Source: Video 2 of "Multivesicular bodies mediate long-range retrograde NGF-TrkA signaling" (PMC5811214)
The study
The authors grow sympathetic neurons from newborn Ntrk1-Flag knock-in mice (Flag-tagged TrkA, the NGF receptor) in microfluidic chambers that separate distal axons from cell bodies, and ask what kind of endosome carries TrkA along axons after NGF is given to the distal axons.

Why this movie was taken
It is one of a set of live recordings, each with a different endosome marker. Surface Flag-TrkA on distal axons was labelled with fluorescent anti-Flag antibody (magenta, middle panel). A lentivirus expresses EGFP-Rab7, a marker of multivesicular bodies and late endosomes (cyan, bottom panel). Top panel: merge. Not every axon expresses the EGFP marker. The view is of axons in the middle grooves, next to the distal axon compartment; right is the retrograde direction, towards cell bodies. Numbered circles (1-3) are the authors' marks on puncta. Spinning disk, 37 °C, 2 frames per second; printed clock 00:00 to 02:40 (min:s). No scale bar is visible in the frames supplied.

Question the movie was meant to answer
Do Flag-TrkA and EGFP-Rab7 signals occur together in these axons, and how, if at all, do the puncta move?

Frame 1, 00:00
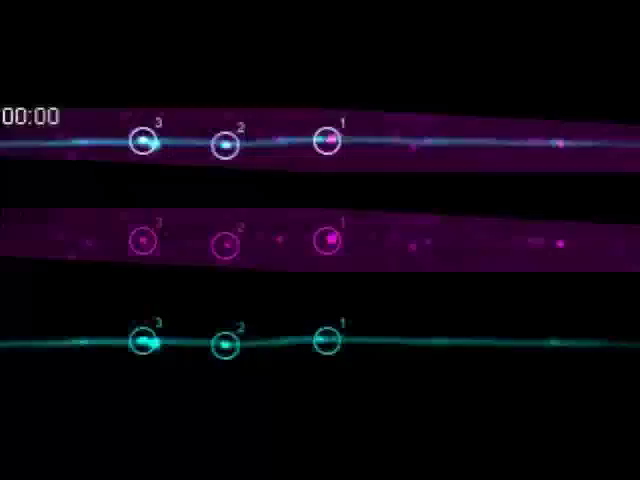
Sympathetic axons depend on NGF released by their targets. NGF binds TrkA at the axon tip, the receptor is internalised, and TrkA-bearing endosomes are known to be carried by dynein along microtubules toward the cell body, where their signal supports survival. What kind of endosome makes the trip is the question here. Rab7 recruited to a membrane marks late endosomes and multivesicular bodies, so a TrkA carrier of that class should hold both labels and move with them together.

At this moment one axon in the groove expresses EGFP-Rab7. Rab7 fills it as a continuous faint line, probably a cytosolic pool plus small unresolved membranes, and concentrates in a few puncta that are probably late endosomes. Puncta 2 and 3 are rich in Rab7 but carry only weak Flag-TrkA. At 1 the balance reverses: a strong TrkA punctum sits just on the cell-body side of a weaker Rab7 spot. These could be two neighbouring organelles, or one moving carrier displaced between exposures if the channels were taken in sequence. Other TrkA puncta have little or no distinct Rab7, and some may belong to unlabelled axons sharing the groove. So TrkA and Rab7 content varies between puncta; a still cannot show motion, and shared travel would be the stronger test of a common organelle.

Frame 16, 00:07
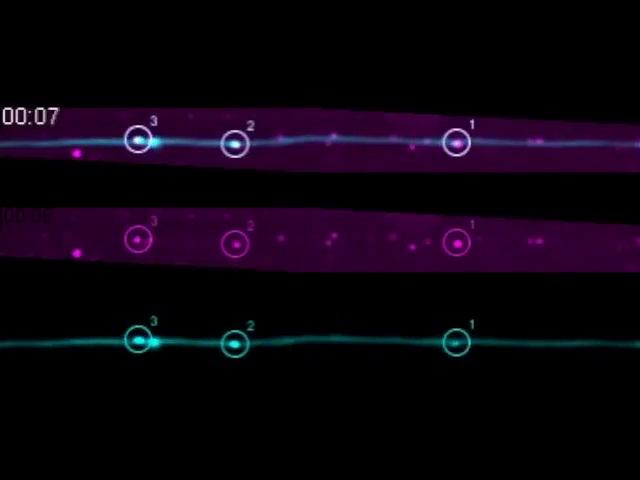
The axon is carrying TrkA and Rab7 toward the cell body together. Punctum 1 runs retrogradely with both signals, slowing near 00:06 after its fastest stretch. TrkA leads Rab7 by a varying gap, which narrows at 00:05 and 00:07. A gap that opens during travel and closes at slow moments is what sequential exposures of one moving carrier would produce, so a single late endosome now looks likelier than two neighbours, though a tethered pair is not excluded. Dynein probably drives the run, with uneven speed reflecting brief motor stalls or obstacles.

Puncta 2 and 3 hold both labels but barely advance: 2 jitters with slight net retrograde progress, and 3 shifts slightly distally. They may be tethered or under balanced opposing motors. A smaller body with faint TrkA and Rab7 runs up from the distal side and reaches 3 by about 00:04, where its signals can no longer be separated; fusion, docking and simple overlap are all possible.

Ahead of 1, another TrkA punctum with faint Rab7 leaves the view cellward. A bright TrkA punctum also enters retrogradely beside the EGFP-positive axon, probably in an unlabelled neighbour, so its lack of Rab7 signal is uninformative.

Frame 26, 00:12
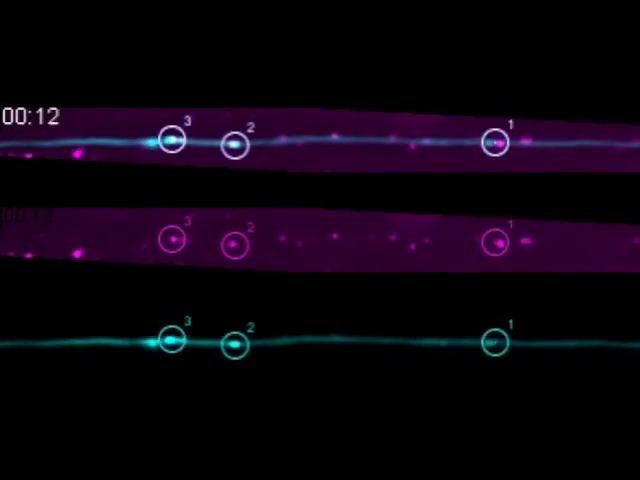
Two Rab7-bearing carriers now show stop-and-go retrograde transport. Punctum 1 is almost stationary until about 00:10, with TrkA and Rab7 nearly superimposed, then runs cellward again with TrkA leading. The gap has again closed at the pause and reopened with motion, which strengthens the case for one TrkA-positive late endosome imaged sequentially, though a tethered pair remains possible.

Punctum 3 also starts moving, carrying both labels past a nearly stationary Rab7-rich body that was just cellward of it and now lies distal, with little distinct TrkA. Their separation argues against a full merger. My earlier tethering idea for 3 can therefore have been only temporary; dynein has probably gained the upper hand, perhaps after release from an anchor or opposing kinesin.

Punctum 2 keeps both labels but only jitters, with no clear net travel, so late endosomes in the same axon differ in motility. The bright TrkA punctum beside this axon has also stalled, so pausing is not unique to the Rab7-labelled carriers.

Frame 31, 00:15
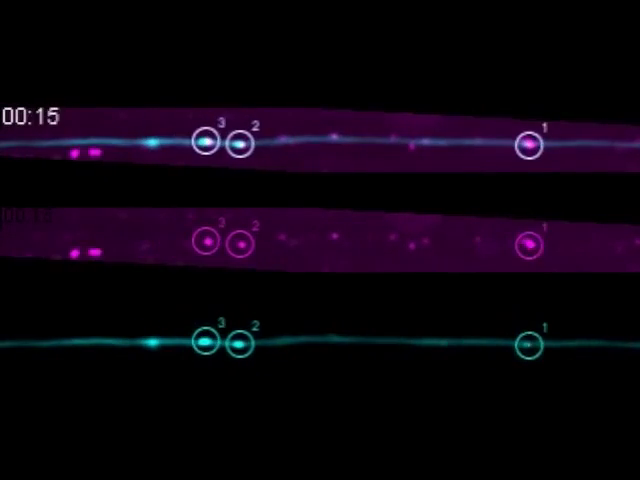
Puncta 1 and 3 keep travelling retrogradely with TrkA and Rab7 together, at uneven speed: 3 advances in short steps until 00:14, then lengthens its stride, while the Rab7-rich body it left stays put. TrkA again leads Rab7 in 3, so two differently composed carriers now show the same displacement, as sequential exposures would produce. Punctum 2 edges cellward as 3 closes in, its TrkA shifting from the distal to the cellward side of its Rab7. The movement is small, but probably the start of net transport rather than jitter.

Punctum 1 reaches a stalled TrkA punctum ahead of it and their TrkA signals become inseparable; fusion, docking and mere passing cannot yet be distinguished.

Beside this axon, a second TrkA carrier catches the stalled one. They overlap, then separate as one moves cellward, which argues against lasting fusion. Either the newcomer overtook, or the stalled carrier was released; their identities cannot be followed through the overlap.

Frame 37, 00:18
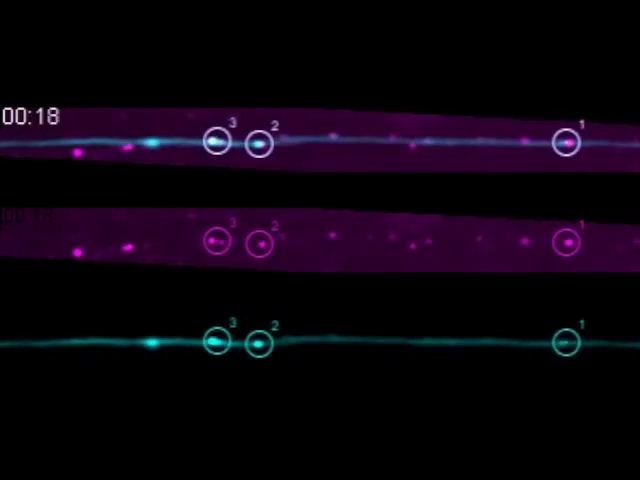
Punctum 1 leaves the stalled TrkA body behind and runs toward the cell body, lengthening its steps from 00:16. The stalled body reappears near where the two overlapped, with little distinct Rab7. They have therefore not fully and lastingly fused: 1 passed it or docked briefly, though a small exchange of membrane or receptor cannot be excluded. Within 1, TrkA again leads Rab7.

Punctum 2 now advances steadily cellward with both labels, confirming that its earlier shift began net transport; dynein has probably won out over a tether or opposing kinesin. Punctum 3 instead stalls from about 00:16 to 00:17, its TrkA falling back onto the Rab7, as sequential exposures of a pausing carrier would give. At 00:18 it edges forward and both signals stretch along the axon. This could be motion during exposure, membrane elongation or two bodies beginning to part.

Beside this axon, one TrkA carrier runs cellward and then pauses, while its former partner barely moves.

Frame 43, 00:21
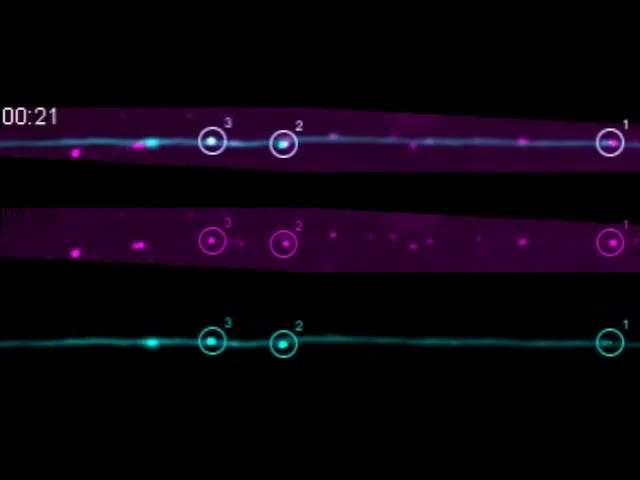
Punctum 1 sustains its run toward the cell body while punctum 2 advances in steady but smaller steps, with TrkA ahead of Rab7 in both. Late endosomes in this one axon therefore move at different speeds at the same time, probably because dynein engagement, cargo load or local drag differs.

Punctum 3 instead stalls. By 00:19 its stretched signal has collapsed into a compact spot with TrkA and Rab7 superimposed, near the distal end of the former stretch. The slight forward movement at 00:18 was therefore not a lasting restart. By 00:21 a faint TrkA signal lies just cellward of 3. It could be a small body that parted from 3, but its origin was not seen, so transient elongation or an unrelated passing carrier remains possible.

Beside this axon, the leading TrkA carrier resumes slow cellward movement after 00:19 and now abuts the stationary Rab7-rich body. This proximity alone does not show contact, as they may lie in different axons.

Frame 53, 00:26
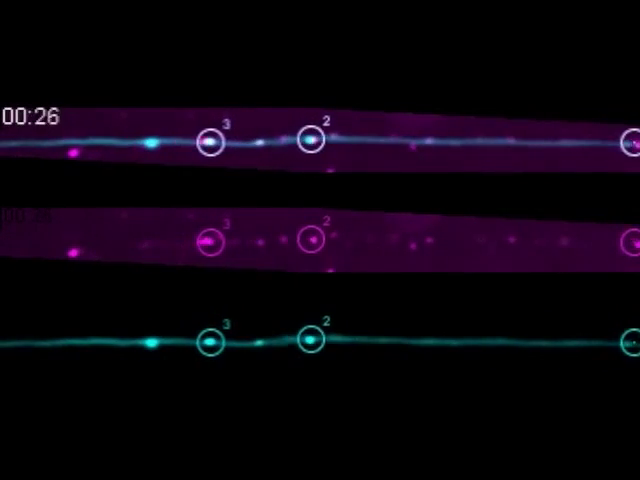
Transport stays stop-and-go, and three Rab7-positive bodies now behave differently in one axon. Punctum 1 pauses from about 00:22 to 00:25 with TrkA and Rab7 superimposed, then runs out of view cellward, TrkA leading. Punctum 2 advances steadily with both labels, exposing a faint, stationary TrkA spot it had probably passed over. Punctum 3 remains stalled.

The faint signal ahead of 3 resolves into a small body holding both TrkA and Rab7, which creeps cellward until about 00:25. This weakens transient elongation and fits a body parting from 3, though fission was not seen. It could equally be the small dual-labelled carrier that ran into 3 near 00:04, now leaving after docking.

The leading TrkA carrier runs past the Rab7-rich body after about 00:23 and reaches 3 at 00:26. It came in clearly outside the EGFP-positive axon and has only gradually converged on its line. Organelles do not hop between axons, so it probably travels in an unlabelled neighbour that meets or crosses this one, and its lack of Rab7 stays uninformative.

Farther cellward, one TrkA punctum resolves into two dimmer ones moving apart, by fission or separation of overlapping carriers.

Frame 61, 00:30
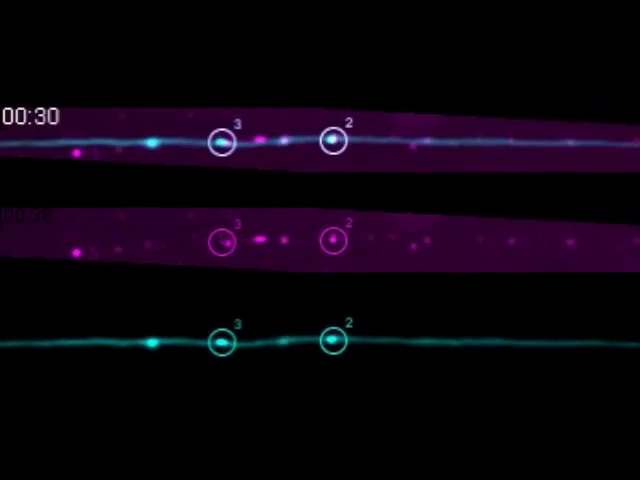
Punctum 3 regains retrograde movement after 00:28, its TrkA leading Rab7, while punctum 2 pauses until about 00:27 and then runs cellward with both labels; by 00:30 its signals nearly coincide.

The bright TrkA carrier passes 3 between 00:26 and 00:28, pauses just ahead, then advances again by 00:30. Punctum 3 keeps its own TrkA and Rab7 and the carrier emerges with no distinct Rab7, so lasting fusion is unlikely. The carrier came in on one side of the EGFP-positive axon and now lies slightly off its midline on the other side. A path that crosses the axon fits a neighbouring axon better than a Rab7-poor carrier within this one, so passing 3 was probably only an optical overlap.

The small dual-labelled body ahead of 3 steps cellward onto the faint stationary TrkA spot and, by 00:29, their TrkA is inseparable; docking, fusion and passing cannot yet be told apart. Beside the axon, a faint TrkA body appears cellward of the long-stalled punctum by 00:28 and moves away, perhaps by fission or after an unresolved overlap.

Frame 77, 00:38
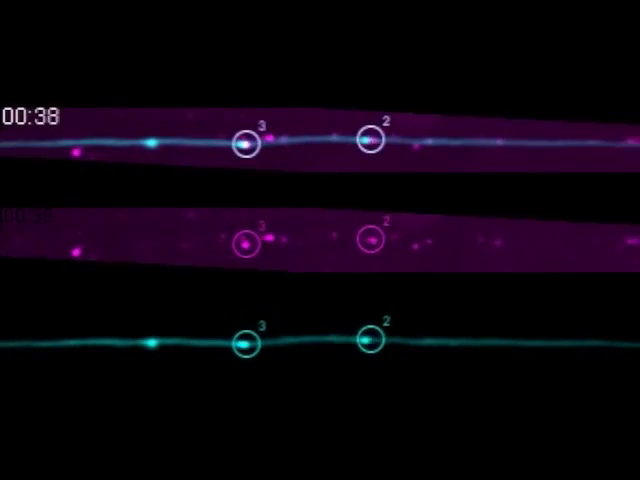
The small dual-labelled body separates from the stationary TrkA spot by 00:32, leaving the spot in place and taking the distinct Rab7 cellward. Lasting fusion is thereby unlikely, leaving passing or brief docking. The body speeds up from about 00:35, reaches the back of punctum 2 by 00:36 and is no longer distinct by 00:37, its signals apparently overlapping those of 2.

Punctum 2 pauses with TrkA and Rab7 superimposed until about 00:33, then accelerates cellward, TrkA leading. The faint TrkA spot left where it paused was already there before 2 arrived, so 2 had covered a resident body rather than shed one. A pause right at a resident TrkA body could mean brief docking or crowding, though coincidence is possible.

The restart of 3 was brief: it stalls from about 00:31 to 00:36, with slight backward drift, before running cellward with both labels, probably as dynein re-engages. The bright TrkA carrier ahead stays stalled. Farther cellward, a faint TrkA punctum creeps distally, so TrkA movement here is not exclusively retrograde; kinesin may be pulling it, though its axon is uncertain.

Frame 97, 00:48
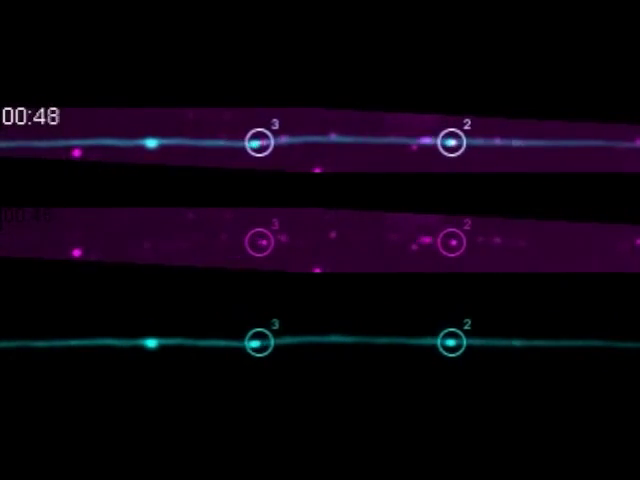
Retrograde transport continues with the carriers still out of step. Punctum 2 moves cellward with both labels, fastest until about 00:41. As it slows, its TrkA, which had led Rab7, comes to nearly overlap it, again fitting one late endosome imaged sequentially. Punctum 2 crosses an off-axis TrkA spot, which stays in place, so lasting fusion is unlikely. It then covers a fainter spot just ahead, where overlap cannot yet be told from capture. From about 00:44 a faint Rab7 body emerges ahead of 2, carrying weak TrkA by 00:48; it is probably the small late endosome that came up behind 2 near 00:36 and has now overtaken it.

Punctum 3's last run was brief: it stalls until about 00:44, creeps, then by 00:48 is running with TrkA leading Rab7, probably as dynein regains the upper hand.

The bright TrkA carrier ends its stall, accelerates after 00:41 and closes on 2, passing stationary TrkA spots. It runs close to the EGFP-positive axon, at first slightly to one side, without distinct Rab7, as expected of a carrier in a closely apposed neighbour. The Rab7-rich body stays put, so Rab7 alone does not ensure movement.

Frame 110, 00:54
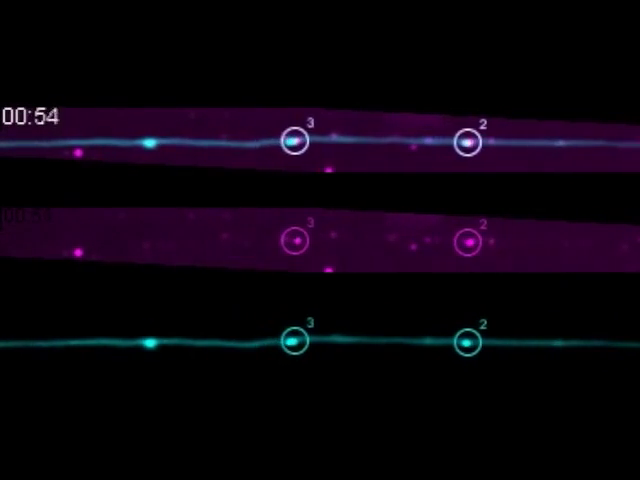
The bright TrkA carrier, without distinct Rab7, catches punctum 2 between 00:50 and 00:51, and their TrkA becomes one brighter signal that advances cellward on the Rab7 spot through 00:54. Docking or fusion could pool TrkA in a late endosome, but the carrier arrived from outside this axon and probably runs in an apposed one, so optical overlap of two carriers at matched pace is at least as likely; only a few seconds have been seen. Behind 2, both resident TrkA spots it crossed are again in place by 00:51, so it captured neither.

Punctum 3 runs fastest until about 00:50, then advances in small steps. TrkA leads the elongated Rab7 signal most widely in the fast stretch and less as 3 slows, so sequential exposures explain most of the offset, though a small internal separation is not excluded.

Ahead of 2, the small Rab7-positive body that emerged from it, with weak TrkA at times, moves cellward and speeds up after 00:52. The Rab7-rich body remains stationary.

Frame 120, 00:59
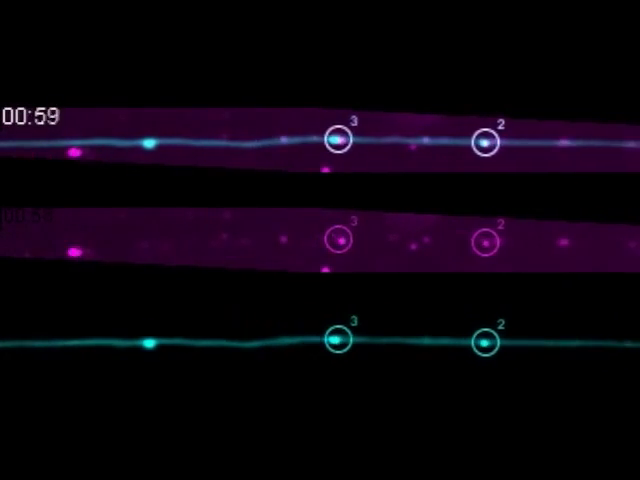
The bright TrkA carrier and punctum 2 part company, so they did not lastingly fuse, although brief docking or exchange is not excluded. From 00:55, a TrkA signal streaks out ahead of 2, becoming a compact spot by 00:58 and running well cellward by 00:59, again without distinct Rab7. The streak is probably fast movement during exposure, although membrane stretching could contribute. Punctum 2 advances more slowly with its Rab7 and about as much TrkA as before the meeting. It therefore kept no lasting gain, even though the departing spot is dimmer than the carrier had been; speed, focus or TrkA left elsewhere could explain that loss.

Punctum 3 moves cellward in uneven steps, with its longest advance between 00:56 and 00:58. TrkA leads its elongated Rab7 signal throughout, as expected while it keeps moving. A faint, stationary TrkA spot reappears behind it; the spot was visible there before 3 arrived, so 3 had covered rather than shed it.

Beside this axon, a new TrkA carrier enters retrogradely at 00:56 and overlaps the long-stalled punctum by 00:59; fusion and passing remain unresolved. The Rab7-rich body stays put.

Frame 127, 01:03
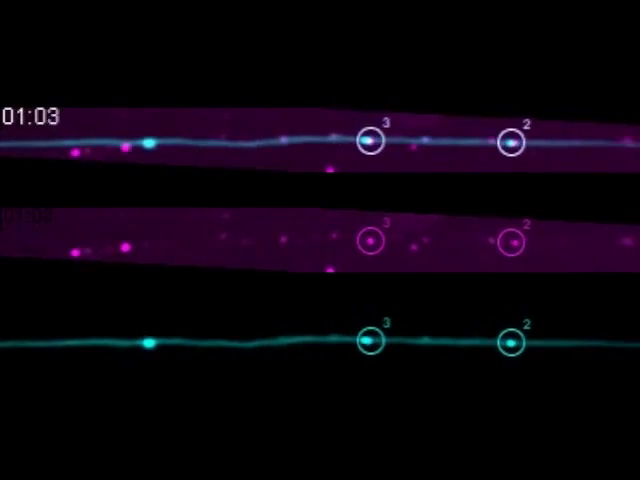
Beside the EGFP-positive axon, the overlapping TrkA carriers separate, so they did not lastingly fuse. They become two touching spots by 01:01, then one runs cellward toward the stationary Rab7-rich body. The other ends close to the old stall site after a small cellward shift and return; a brief tether could have pulled it, but overlapping signals could mimic this. Which one left is uncertain. A fainter TrkA body enters behind them, and one lies just cellward of the stall site by 01:03, probably after passing.

Punctum 3 advances unevenly and slows by 01:03. Its TrkA leads Rab7 and the gap narrows as it slows, again as sequential exposures would give. Punctum 2 accelerates after 01:01 with TrkA leading, while the TrkA carrier ahead slows.

Faint, stationary TrkA spots lie where 2 and 3 recently were. Spots were already visible close to both places before the late endosomes passed, so the endosomes probably uncovered resident bodies; nothing shows them shedding receptor, though a small loss could go unnoticed.

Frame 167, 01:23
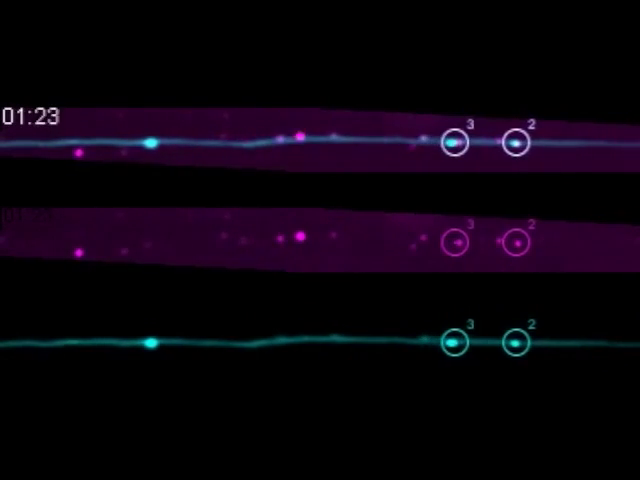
Punctum 3 catches up on punctum 2 through a run, a stall and a reversal. It runs cellward until about 01:09, then stalls among two stationary TrkA spots, drifts distally by 01:16 as if kinesin or a tether briefly won, and resumes, probably dynein-driven. Both spots reappear behind it, so lasting fusion is unlikely; crowding or docking there may have caused the stall. In 3, TrkA leads widely at 01:06, overlaps Rab7 during the stall, falls slightly distal to it during the reversal and leads again at 01:23. A gap that follows the direction of travel argues for one carrier imaged sequentially.

Punctum 2's acceleration did not last: it keeps both labels but only jitters, with a faint TrkA spot just behind.

The bright TrkA carrier overlaps the Rab7-rich body at 01:09, then runs past it by 01:13 without acquiring distinct Rab7, so they did not lastingly fuse. It pauses around 01:16 to 01:19, then passes another stationary TrkA spot. It crosses from one side of the EGFP-positive axon to the other, retracing the path of the earlier bright carrier and slowing at the same two places. Both probably travel in one unlabelled neighbouring axon with its own slow spots.

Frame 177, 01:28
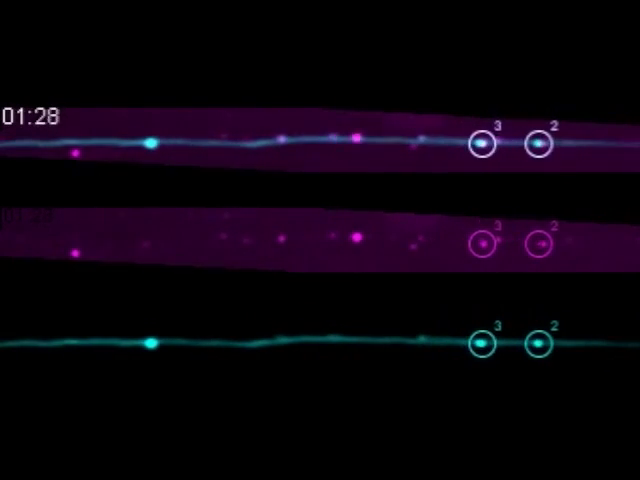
Punctum 2 ends its jittering pause and both marked late endosomes now travel toward the cell body, each keeping TrkA with Rab7. They go in uneven steps, punctum 2 nearly holding around 01:26 before its longest advance, yet cover similar distances, so 3 barely gains on 2. The faint TrkA spot behind 2 stays put as 2 leaves and 3 closes on it, showing that it is not attached to 2. TrkA stays cellward of Rab7 in both, with a gap that varies in 3 and widens as 2 speeds up, again fitting motion between exposures.

The bright TrkA carrier runs fastest after 01:26 and passes another stationary TrkA spot, which reappears behind it. Slight Rab7 swellings coincide with such stationary spots but not with this brighter carrier, so bleed-through is unlikely: some may be parked, weakly Rab7-positive endosomes, though axon swellings could look similar.

Beside the axon, a faint TrkA body drifts distally overall until about 01:25, then becomes indistinct, perhaps kinesin-driven. The Rab7-rich body remains stationary.

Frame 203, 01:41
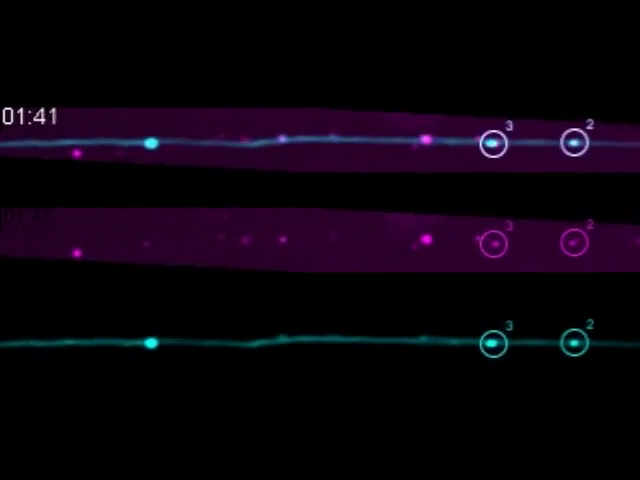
Transport becomes discontinuous again, and punctum 2 draws away from punctum 3. Punctum 2 runs cellward until about 01:30, nearly stops from 01:34 to 01:38, then steps forward by 01:41, keeping Rab7 and dim TrkA that are almost superimposed. Punctum 3 advances only until about 01:32, then stalls with both labels.

At the stall, 3 overlaps the faint TrkA spot that lay ahead of it. By 01:38 a similar spot emerges on its distal side and moves farther distally through 01:41, without distinct Rab7. The spot probably passed 3 in the anterograde direction, perhaps kinesin-driven, so it did not stay stationary as it had earlier. A fragment shed by 3 is less likely, but identities are lost during the overlap.

The bright TrkA carrier runs into a pair of resident TrkA spots at 01:34 and stalls just beyond by 01:36. The off-axis spot reappears behind it; the other, at a faint Rab7 swelling, stays unresolved, so docking, fusion or simple overlap there remain possible.

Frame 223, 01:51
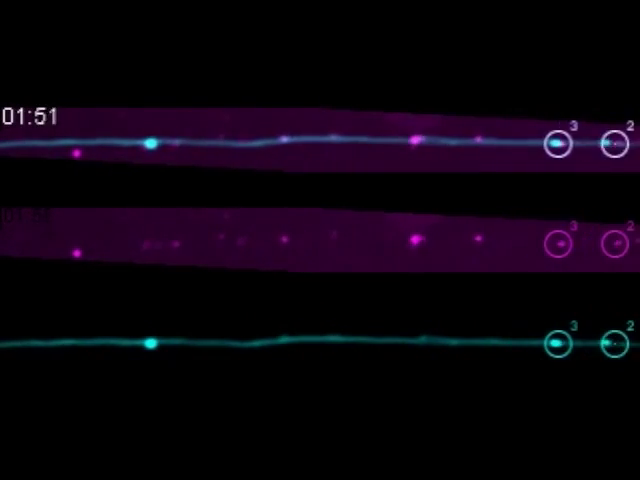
Punctum 3 ends its stall and moves cellward in a fairly sustained, uneven run, carrying TrkA ahead of Rab7 throughout. Punctum 2 instead drifts slightly distally until about 01:44, edges cellward, then runs from 01:49 to 01:51. The two late endosomes draw closer without meeting until 2 accelerates. Opposing motion in one axon argues that each is controlled locally, probably by its own dynein-kinesin balance or tethers. In 2, TrkA nearly overlaps Rab7 during the slow phase but leads widely in the final run, again fitting sequential exposures of one moving carrier.

The TrkA spot that emerged distal to 3 pauses while 3 departs, so it did not remain with 3; whether its distal movement has ended cannot be told from a pause.

The bright TrkA carrier holds, then creeps distally after 01:47 and by 01:51 overlaps the off-axis resident spot. A tether or kinesin could have pulled it back; docking and mere overlap remain unresolved. The Rab7-rich body and the long-stalled TrkA punctum beside the axon remain parked.

